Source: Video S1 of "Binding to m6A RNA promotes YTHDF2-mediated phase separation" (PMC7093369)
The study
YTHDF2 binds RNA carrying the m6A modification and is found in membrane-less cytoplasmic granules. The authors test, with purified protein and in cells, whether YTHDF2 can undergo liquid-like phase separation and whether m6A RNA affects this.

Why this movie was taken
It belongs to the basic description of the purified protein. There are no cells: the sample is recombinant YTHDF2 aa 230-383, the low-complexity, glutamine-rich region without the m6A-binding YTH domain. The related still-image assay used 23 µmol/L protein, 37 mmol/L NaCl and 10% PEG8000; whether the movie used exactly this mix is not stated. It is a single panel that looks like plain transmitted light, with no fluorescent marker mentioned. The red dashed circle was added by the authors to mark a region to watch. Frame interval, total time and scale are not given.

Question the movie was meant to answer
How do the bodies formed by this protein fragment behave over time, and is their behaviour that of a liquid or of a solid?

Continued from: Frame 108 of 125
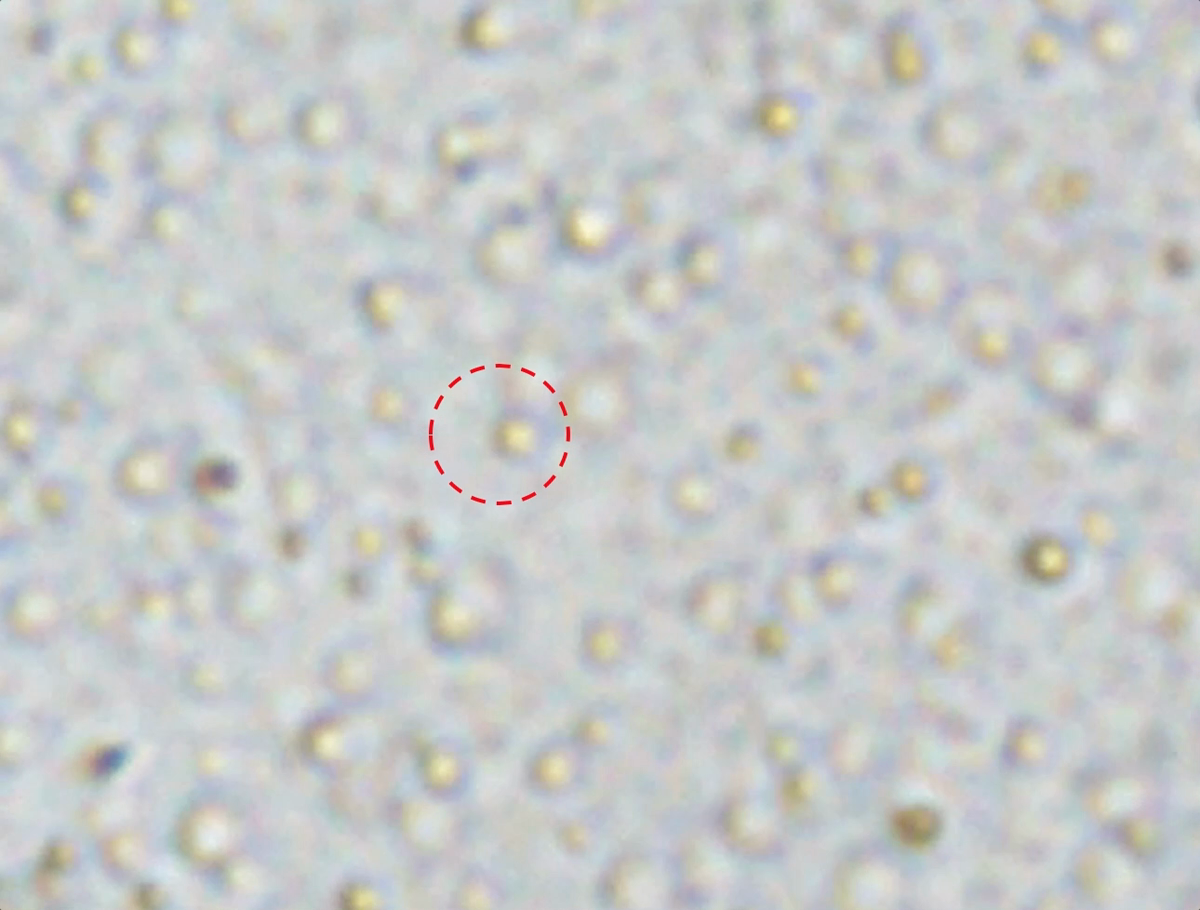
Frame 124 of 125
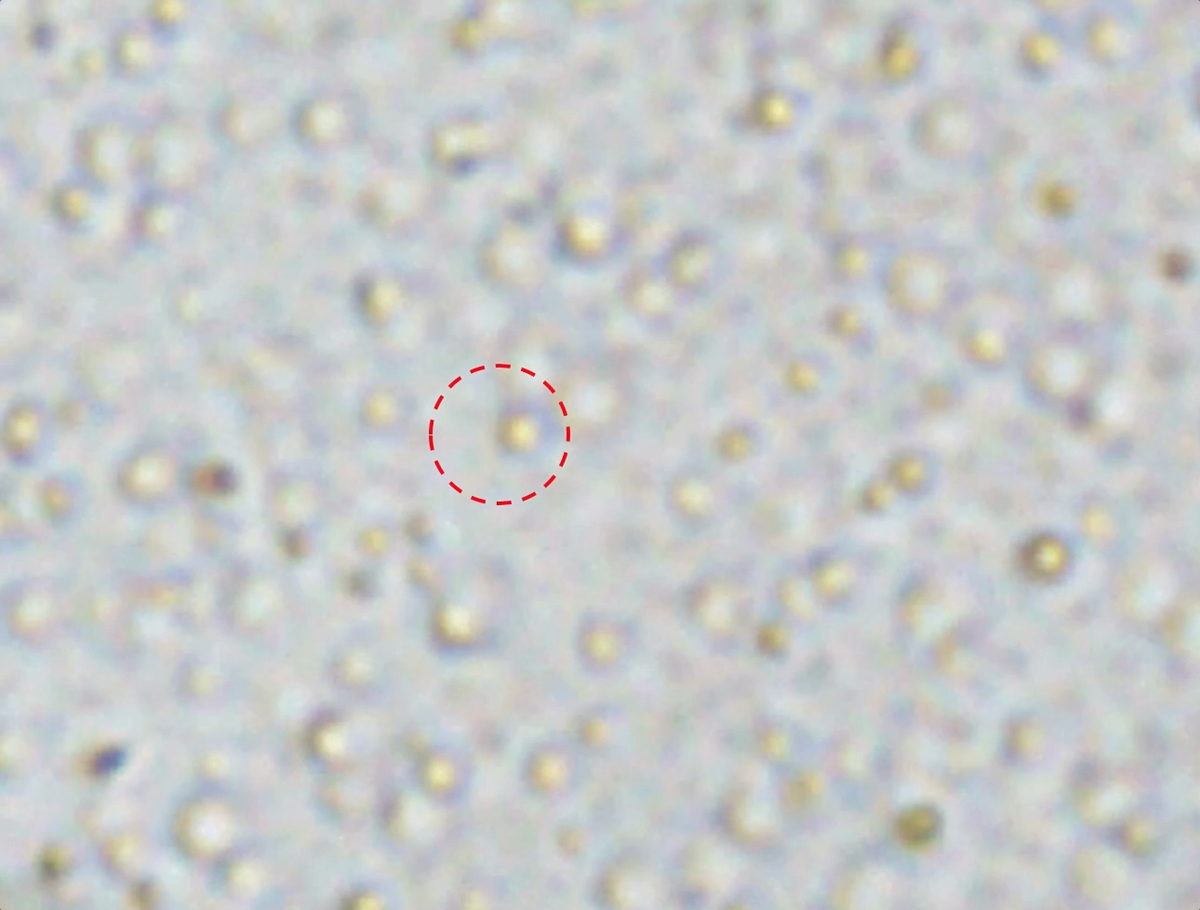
Another pair of droplets possibly fuses, this time near the upper right. The faint body there stays elongated and lobed through frame 116. At frame 119 it is one compact, rounder and higher-contrast body, and it remains so through frame 124. Joined, still-flowing protein rounded by surface tension would do this. The case is weaker than the circled one, because this body already looked compact early in the movie and only later became lobed. A second body sliding past in depth, or a pair turning, would explain both changes, and the compact state is followed only briefly.

The oval droplet near the upper edge shortens further over the same frames, as expected if the chain's former tip has joined it and is relaxing slowly. Beside the large droplet at the lower left, a small body that had seemed attached becomes a clearly separate sphere. Those two had probably only overlapped, so apparent contact here does not guarantee joined protein.

The circled droplet is still single and round. Together with the right-hand fusion, it makes liquid-like behaviour the best reading for at least part of this protein, without RNA or the YTH domain. The persistent close pairs and the oval body below the circle leave slower or gelled material possible. Without a time or size scale, viscosity cannot be estimated.

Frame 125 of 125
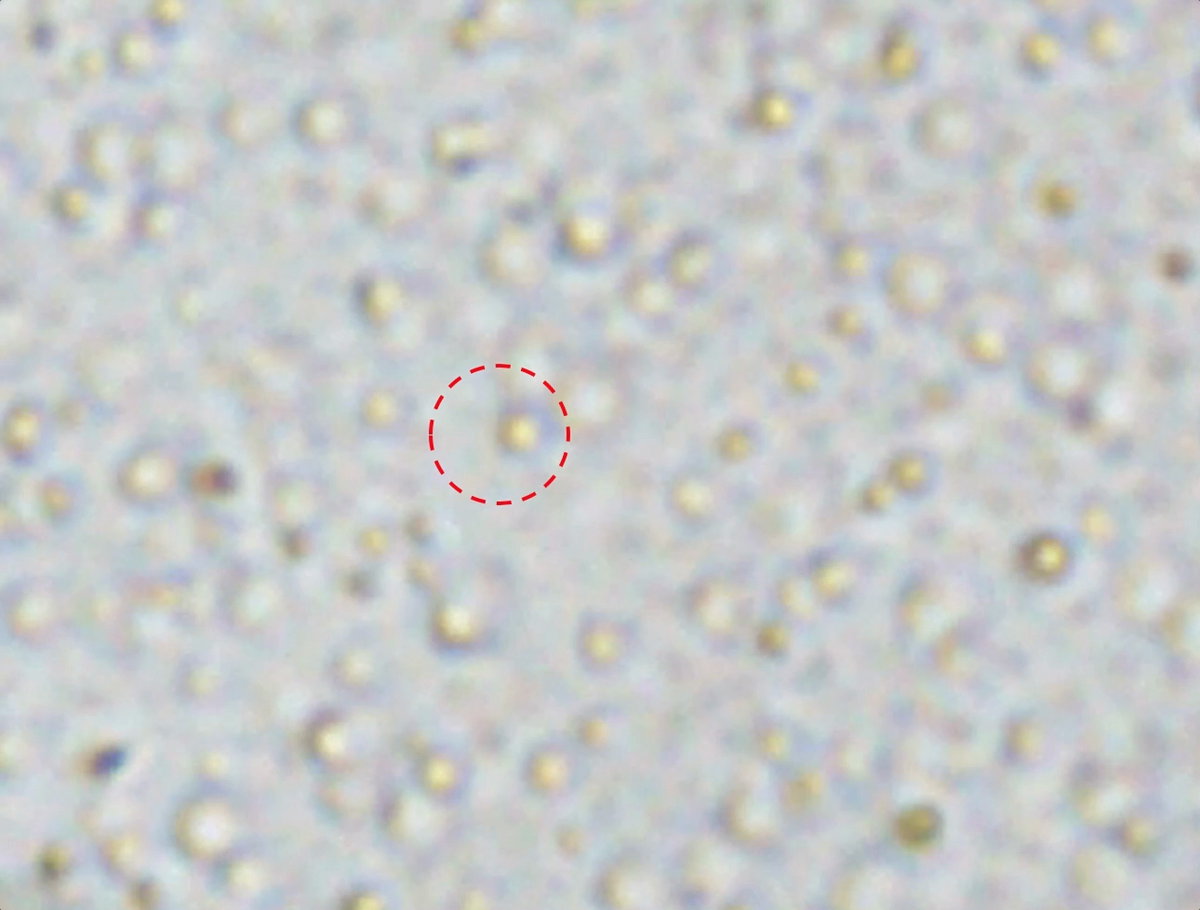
The last frame repeats the picture of frame 124, so it gives no new evidence about whether any remaining pair can fuse. The circled droplet and the one at the right, which probably formed by fusion, end the movie single and round, as expected for liquid protein whose surface tension has already minimised its area. The compact body near the upper right gains no further support and remains the weaker case.

The movie ends with a mixed population. Round, apparently merged droplets lie among close pairs that still show two centres, such as the small body beside a larger one to the right of the circle. Those pairs may be waiting for a buffer film to drain, lying at different depths, or partly gelled. Fusion shows that some of this fragment flows, but internal exchange of protein would need a separate test, such as photobleaching recovery.

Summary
The purified YTHDF2 fragment (aa 230-383) is already separated into protein-rich bodies and dilute buffer at frame 1. Weak contacts between disordered chains probably hold the bodies together, aided by PEG if it was present. Most of the movie is waiting, as bodies jiggle, drift and lie close without merging.

Several pairs then become single bodies. A chain near the upper edge compacts at frame 16, leaving one pale tip beside it. A bright, lobed body above and right of the circle becomes compact at frame 37. The circled pair approaches from about frame 32, forms a dumbbell by frame 44 and is round at frame 56. A pair at the right joins at frame 96. The chain's tip later lines up with its droplet and blends into one oval by frame 104. A lobed body near the upper right compacts at frame 119, the weakest case.

The circled and right-hand bodies stay single and round to the end. The movie holds each picture for about four frames, so it contains only about 31 real time points. Each final rounding falls within one step or a few, and real times are unknown.

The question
The movie answers the question partly, in favour of liquid. Frames 44-60 are the strongest evidence: two bodies form a dumbbell, about 2.3 times longer than wide, and then become one round body that lasts to frame 125. Rigid particles should have kept their outlines. Frames 95-100 show a similar fusion, with frames 12-16 and 36-37 probable further ones.

The bodies lie at different depths, so overlap or tipping can mimic merging, although long-lasting round shapes argue against this. Whether film drainage or slow protein flow sets the pace is not resolved. In other condensates, fusion time depends on viscosity, interfacial tension and how fast the molecular network relaxes (PMC8514506). Without scales none of these can be estimated here, internal protein exchange is not measured, and m6A RNA is not tested.

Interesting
1. Relaxation may not be uniform. The circled dumbbell rounds after a few pictures, but two bodies well above the circle draw into a short rod by about frame 96 and keep two lobes to the end, and the oval formed near the upper edge shortens only slowly. These could be gelling droplets, a persistent buffer film or overlap in depth. I am sure of the shapes, not the cause. Optical-tweezer fusion at different droplet ages would distinguish these.

2. The oval body below the circle keeps an off-centre bright spot throughout. It could be arrested fusion or, less likely, two protein phases; overlap is simplest. The two parts drift together, but neighbours drift similarly, so attachment is uncertain. Labelled protein, three-dimensional imaging and local photobleaching would test it.

3. The chain merges in stages: the larger lobes first, the tip possibly only around frames 100-104. A leftover droplet that waits this long beside its neighbour suggests that some barrier to joining, rather than distance alone, limits growth. Confidence is moderate for the first stage and low for the second, since turning or focus change could contribute. Faster imaging with depth would test it.

